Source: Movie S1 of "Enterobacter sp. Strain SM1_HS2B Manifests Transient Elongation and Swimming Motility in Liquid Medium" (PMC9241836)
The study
The authors follow cell length and motility of HS2B bacteria in liquid culture. HS2B is a hyperswarming strain derived from Enterobacter sp. SM1, a mouse gut isolate, by repeatedly transferring cells from the swarm edge to fresh soft agar. Overnight cultures are diluted 100-fold into fresh LB broth at 37°C, and samples are taken hourly, placed on a slide and sealed under a cover slip.

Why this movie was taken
It shows live HS2B cells of different lengths in liquid medium. It is a single panel; the bright objects on the grey background are bacteria. The paper describes phase-contrast imaging on an inverted microscope, and no fluorescent label is mentioned for this movie. Cells away from the focal plane look blurred. The hour of growth and the objective used are not stated. The printed clock runs from 0.00 to 4.03 s over 142 frames, about 0.03 s apart; the video plays in real time. Scale bar 50 µm.

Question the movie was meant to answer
Do HS2B cells of different lengths move in liquid, and if so, how do their paths, directions and body shapes change over time?

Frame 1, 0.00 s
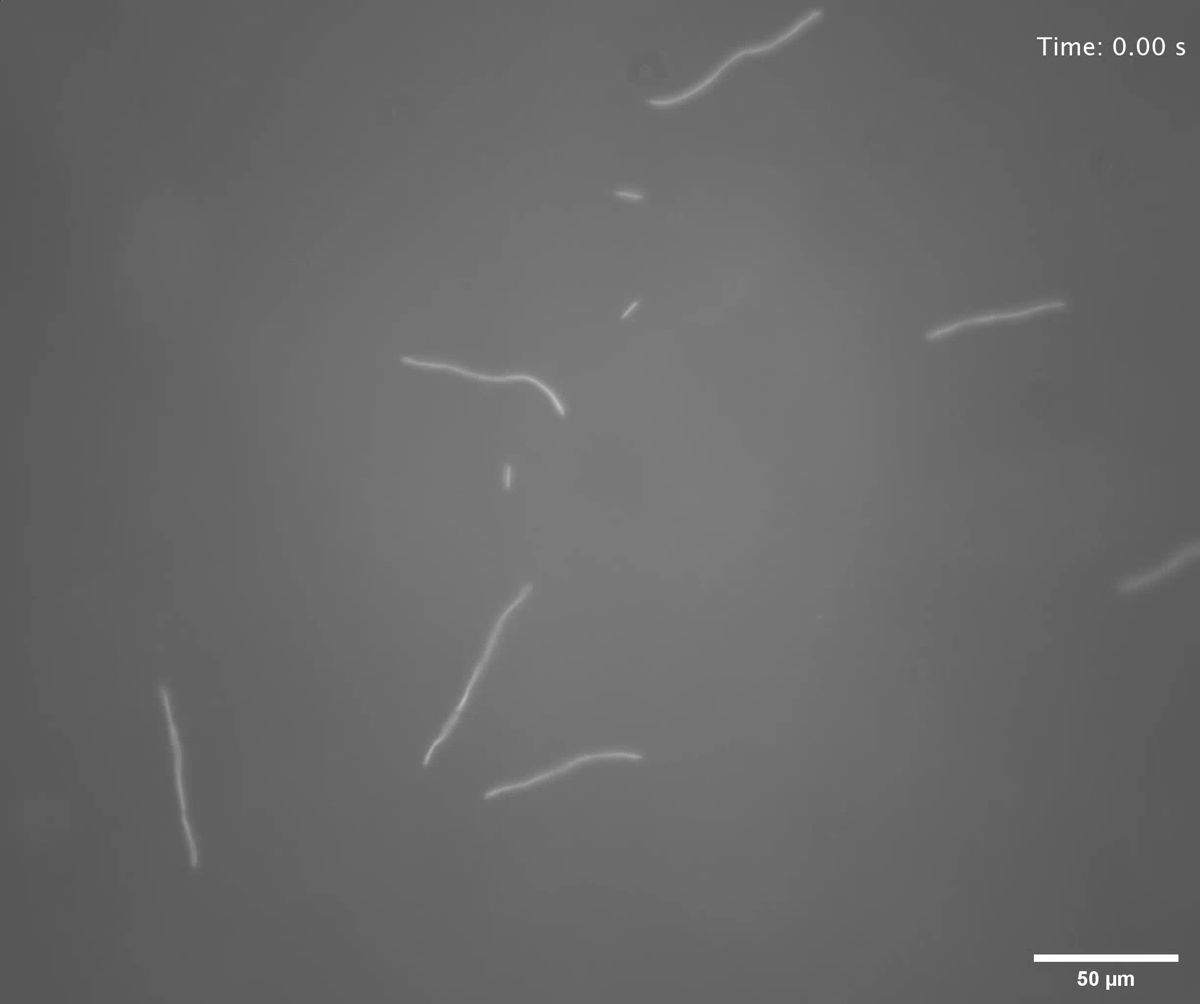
These Enterobacter HS2B cells are at a stage of liquid culture where very different cell lengths coexist: three short rods of roughly 8-10 µm lie among filaments of about 50-70 µm. Filaments like these arise when a rod keeps elongating and copying its contents but divides late or not at all. No clear constriction shows along them, though this resolution could miss an early septum.

Enterobacter generally swims with peritrichous flagella, rotary motors distributed over the cell body. In related enteric bacteria, counterclockwise rotation bundles the filaments and pushes the cell forward, while clockwise switching disrupts the bundle and reorients it. The flagella are too thin to see here, so their activity must be inferred from body movement. A long cell probably carries many motors, but it also faces more drag and strongly resists turning, so the movie tests whether length still permits swimming, reversal and bending.

Most filaments are gently curved, and one central cell is hooked near one end. That bend could be flexing under flagellar or fluid forces, or a fixed curve of the wall; only later shape change can tell. Uneven sharpness along some filaments suggests they tilt through the liquid. A single frame cannot show which cells are swimming.

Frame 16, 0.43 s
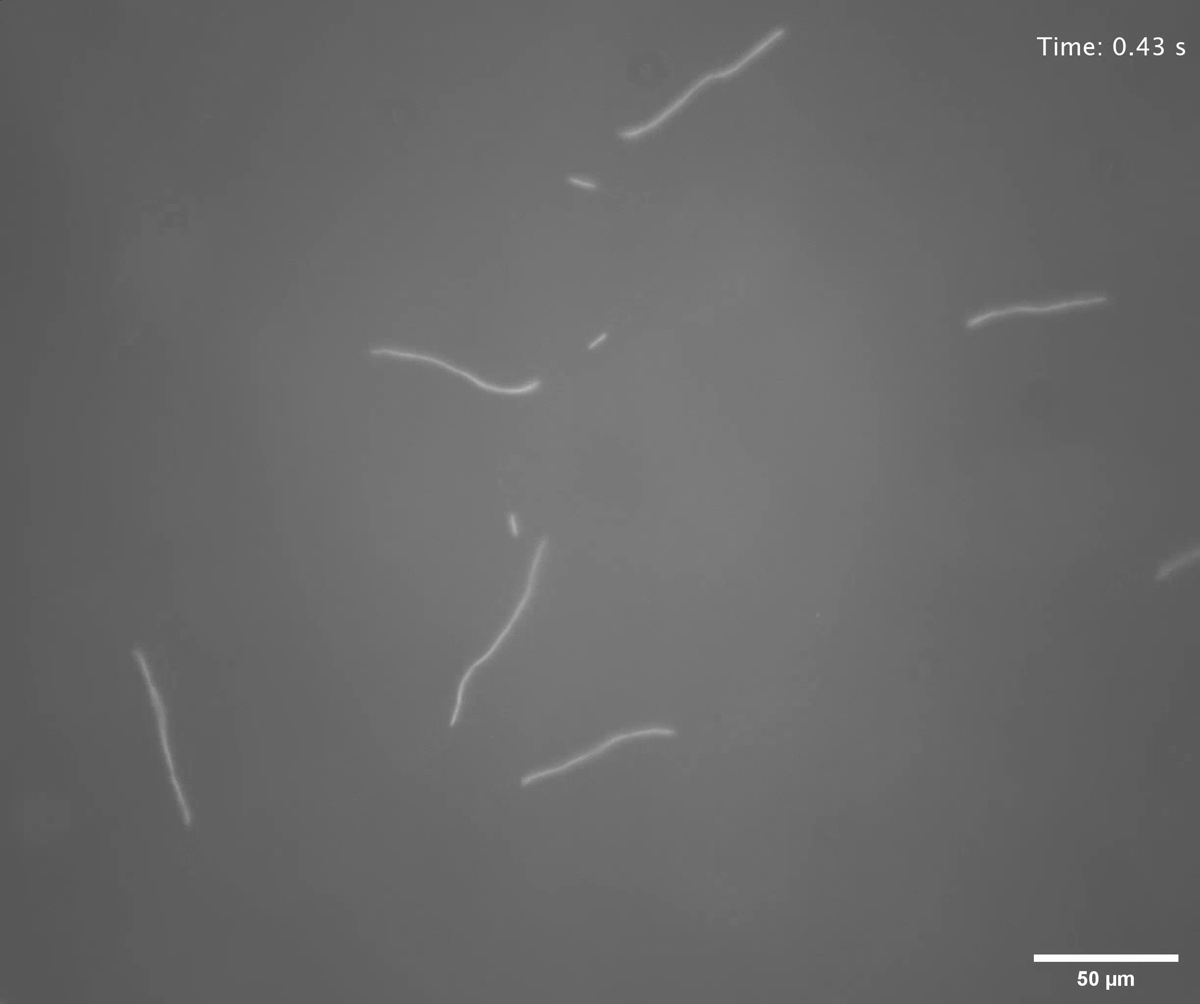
All the cells with trackable motion are swimming, filaments included. Short rods and filaments travel in different directions, mostly along their own long axes, which bulk flow would not produce. The three rods cover about 16 µm (roughly 35-40 µm/s), and most filaments keep nearly the same pace; the hooked cell is slower, near 25 µm/s. Thrust probably scales with length because motors are spread along the body, offsetting the added drag. None reverses.

The hooked cell leads with its straighter end, while its trailing hook swings to one side, looks straight with a brightened tip, swings to the other side, then repeats in about 0.3 s. This favours a largely fixed, bent or helical body rolling about its axis, seen in projection, over active bending. The filament nearest the left edge also regains its kinked outline after about 0.23 s. Rolling is expected because flagellar bundles turning one way must be balanced by body counter-rotation; some elastic flexing could add to it.

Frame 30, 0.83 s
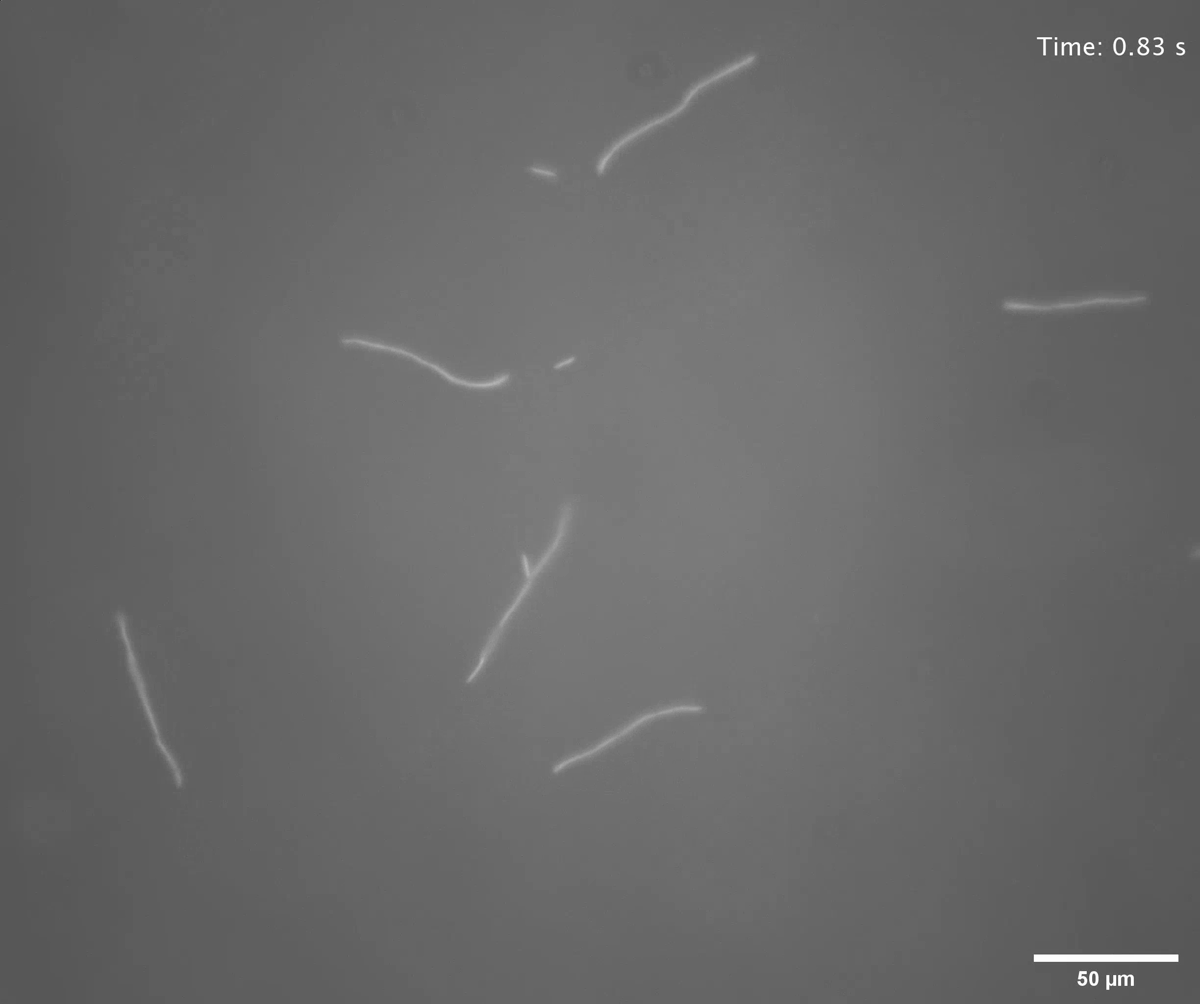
The HS2B cells keep swimming without visible reversals, and the filaments keep pace with the rods: all three rods and most filaments advance at roughly 30-40 µm/s, while the hooked cell still makes only about 28 µm/s. Sustained runs suggest the flagellar motors are pushing together, although motor switching cannot be seen. Paths are not quite straight: filament axes drift by about 5° or less, whereas the rod near the hooked cell turns by about 10°, as expected if long bodies resist turning more.

The hooked cell's trailing bend goes through its full sequence again and regains its original outline in about 0.4 s, somewhat slower than the 0.3 s I gave earlier. The filament nearest the left edge repeats in about 0.2 s, so these look like individual body-rolling rates. The hook probably sweeps a wider circle, adding drag that slows both its rolling and its advance.

The central filament's leading end blurs, probably as it tilts out of focus. A rod swimming the opposite way leans about 12° toward it on approach, then begins to swing back, and now overlaps it, producing a false branch. The rod does not slow, so they may be passing at different depths, though fluid pushed by the filament could be turning the rod.

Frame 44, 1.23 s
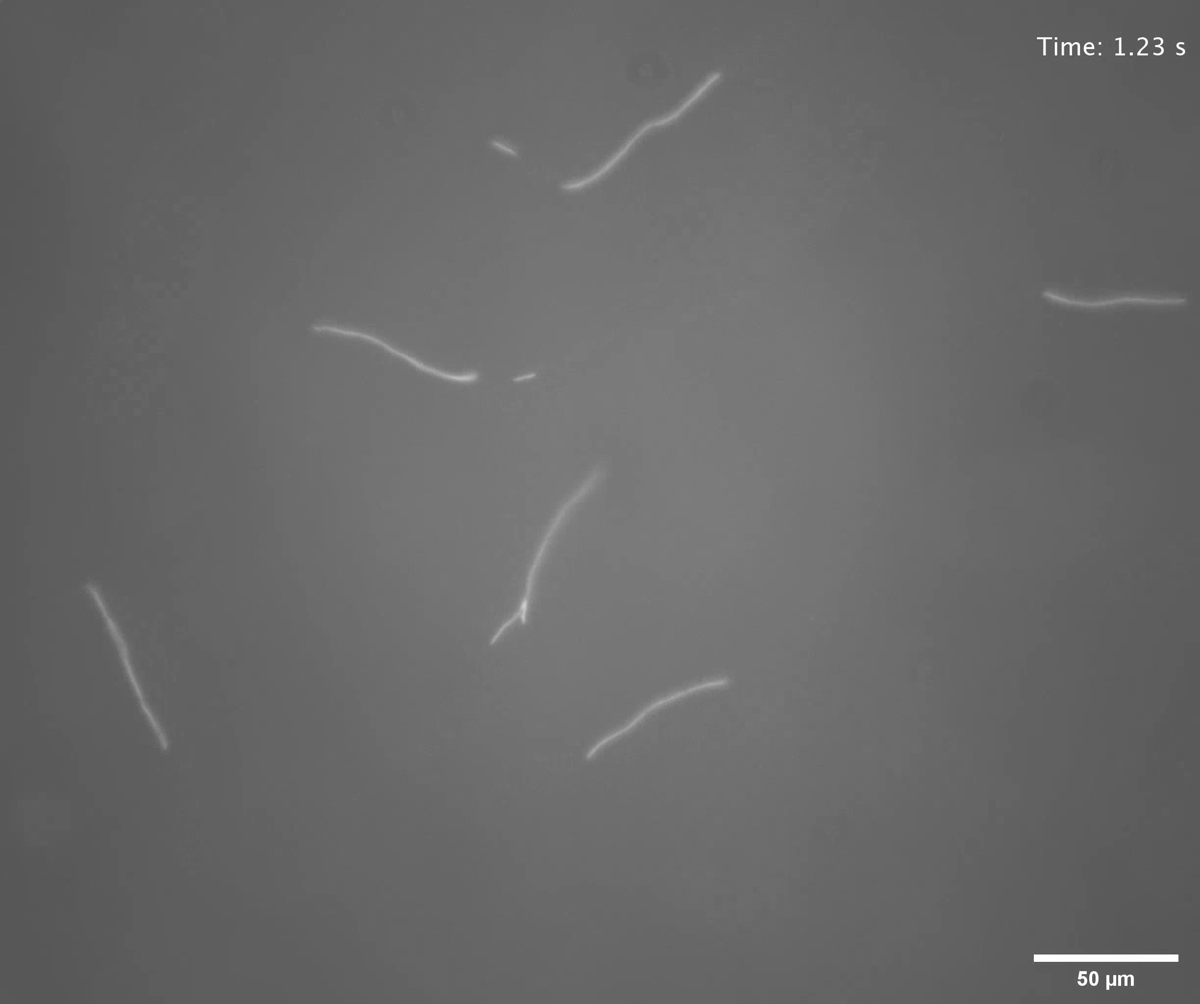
The rod and the central filament come through their crossing still swimming: the rod appears on the filament's other side after about 16 µm in 0.4 s (40 µm/s), while the filament advances at a similar rate the opposite way. This supports passing at different depths. The rod's axis nevertheless turns by about 12° during the overlap, no more than other rods turn alone, so a weak push through the fluid is possible. The filament's rear kinks, straightens and kinks again, so this is probably rolling of a curved body, though brief contact could add to it.

The filament nearest the left edge completes two matching shape cycles, roughly 5 rolls per second, and the lower filament cycles about as fast. The hooked cell manages only about 2.5. Its tip brightens strongly as it passes from hook-up to hook-down and only weakly as it leaves hook-down, as expected if the bend swings through depth, toward focus on one side and away on the other, not flapping in one plane. Yet it still makes about 28 µm/s. The hook therefore probably costs rotation more than forward thrust, since rotational drag rises steeply with distance from the roll axis.

No cell reverses; the other two rods curve by about 10°.

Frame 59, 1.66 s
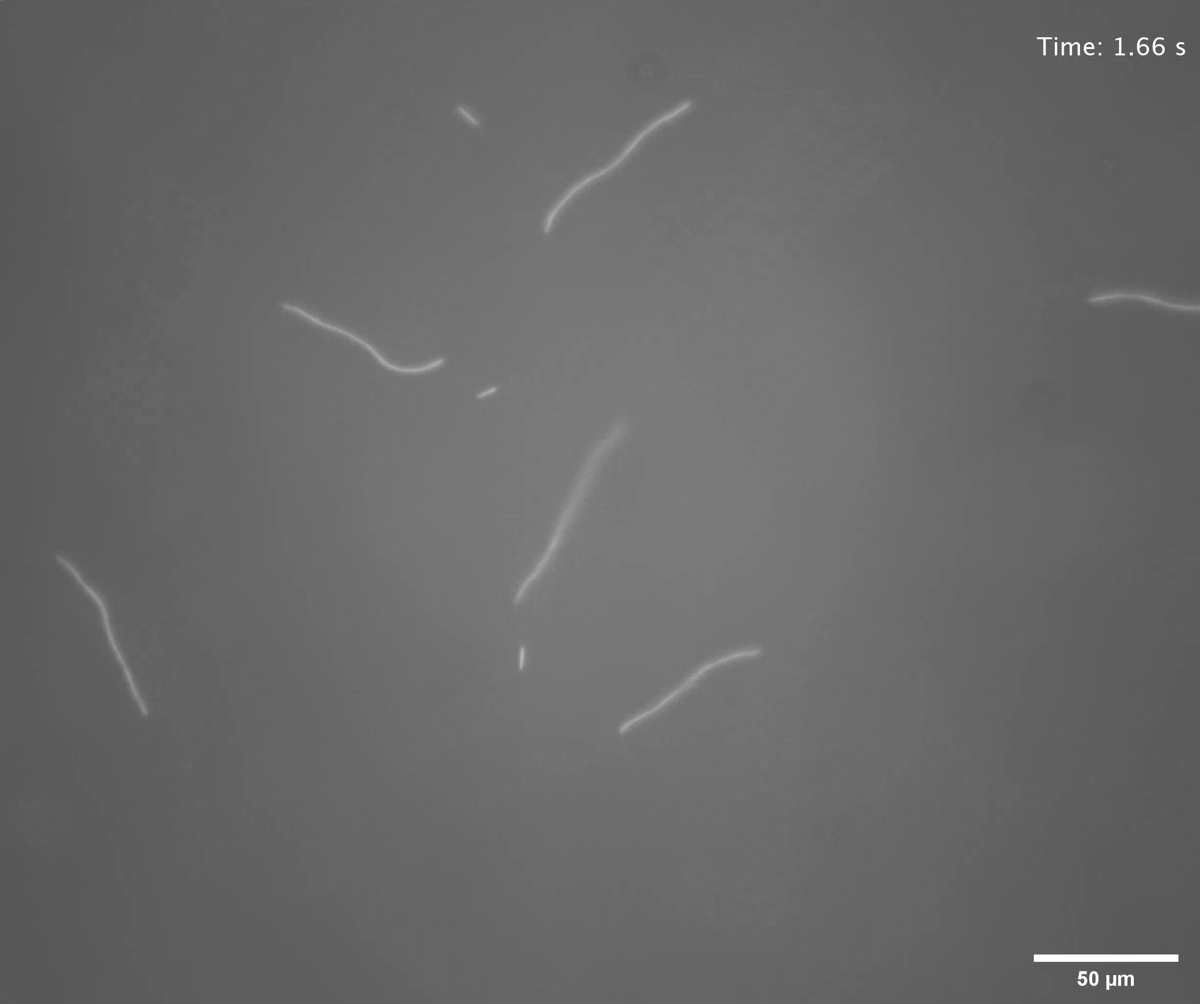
The central filament, now clear of the rod, keeps kinking alternately to either side. This weakens contact as the cause and strengthens rolling of a curved body. More of its length is blurred while it still makes about 40 µm/s, so it is probably swimming at a slant out of the focal plane.

The hooked cell starts to roll a little faster: it repeats its hook-up outline in about 0.36 s and advances at about 29 µm/s. Its tip again flares on the passage from hook-up to hook-down and brightens only faintly on the way back, so the asymmetry recurs from roll to roll, as expected of a fixed bend circling toward and then away from focus.

The rods keep 32-38 µm/s without reversing, yet two turn gently, by roughly 10-15° and in opposite senses. Random reorientation or swimming near opposite glass surfaces could explain this. The filaments show less clear turning, as expected because resistance to turning rises steeply with length.

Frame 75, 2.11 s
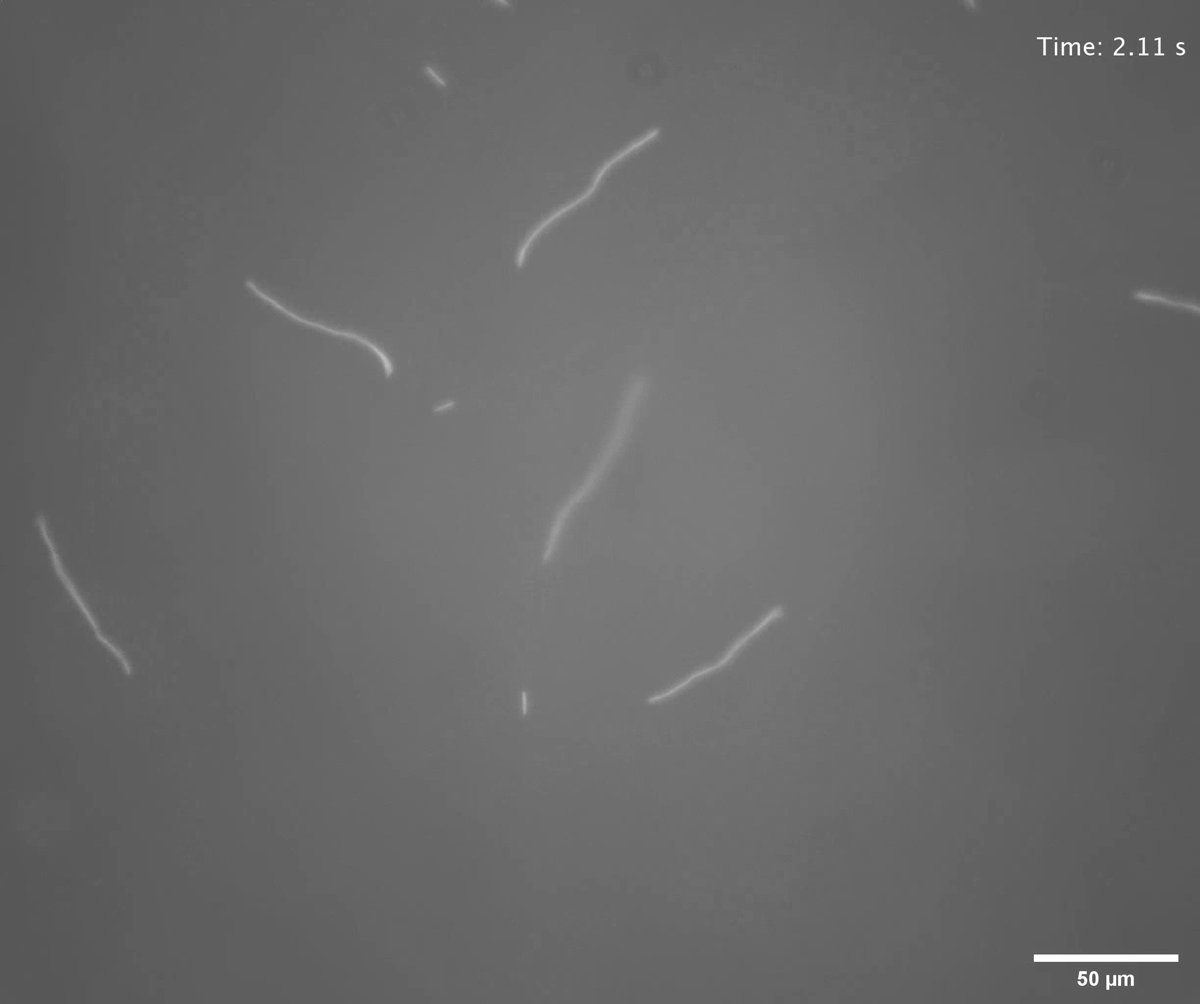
The hooked cell's body roll has quickened to about three turns a second (its hook-up outline returns in 0.3-0.35 s), up from about 2.5, while its swimming speed hardly changes: about 29 µm/s, still below the upper, lower and left filaments at 31-33 µm/s. Its motors may be delivering more torque or driving a better-aligned bundle, but little of that goes into extra advance, so rolling and forward speed seem only loosely tied.

The upper filament swings its leading end between two positions, repeating in about 0.16 s, or just over six rolls per second if no cycles are missed. It thus advances about 5 µm per roll, against about 10 µm for the hooked cell. Body rolling alone therefore does not set speed; flagellar thrust probably does, with body shape mainly setting rotational drag.

The central filament still makes about 40 µm/s as blur spreads rearward, supporting a slanted path out of focus. The rods hold about 34-40 µm/s, and no cell reverses. One filament is leaving the field, while two cells enter at the top edge.

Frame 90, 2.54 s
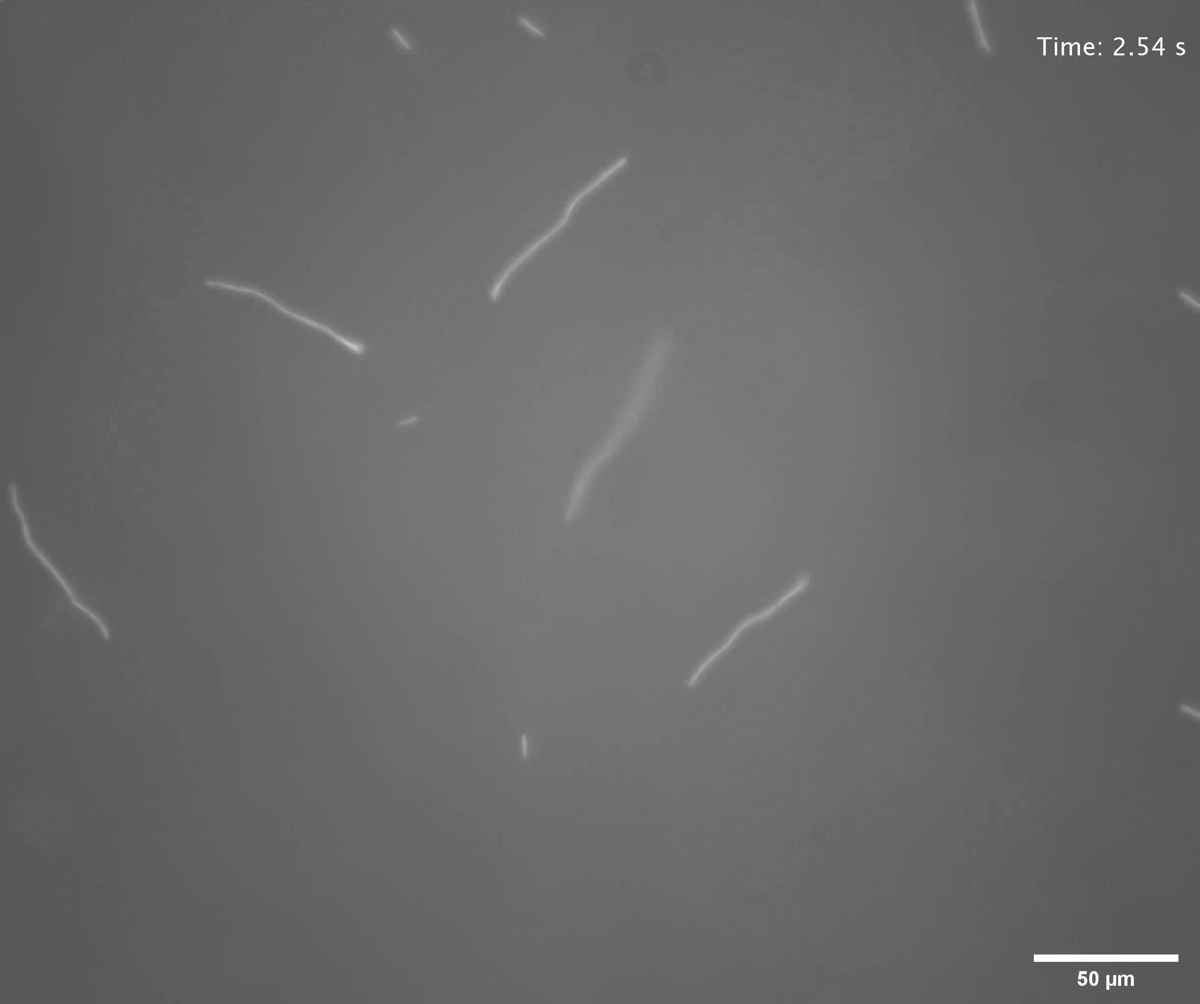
Fast body rolling now shows in the central filament. It regains the same outline about every 0.14-0.15 s, passing through a sharply kinked rear each time, so it probably rolls nearly seven times a second if no cycles are missed. The upper filament follows almost the same timing. At about 38 µm/s the central cell advances roughly 5 µm per roll, much like the upper one. Recurrence of the same outlines far from any neighbour fits a stable, probably helical body turned by torque balance, although elastic bending could still add to it. Blur now reaches its rear end too, so it is still slanting out of focus.

The hooked cell repeats in about 0.29 s and keeps about 30 µm/s, so its faster rolling has lasted. The left filament stays near five rolls per second.

Rods hold 32-40 µm/s, and no cell reverses. One newly entered cell is an approximately 11 µm rod; another already shows about 19 µm and is longer, adding to the range of swimming lengths.

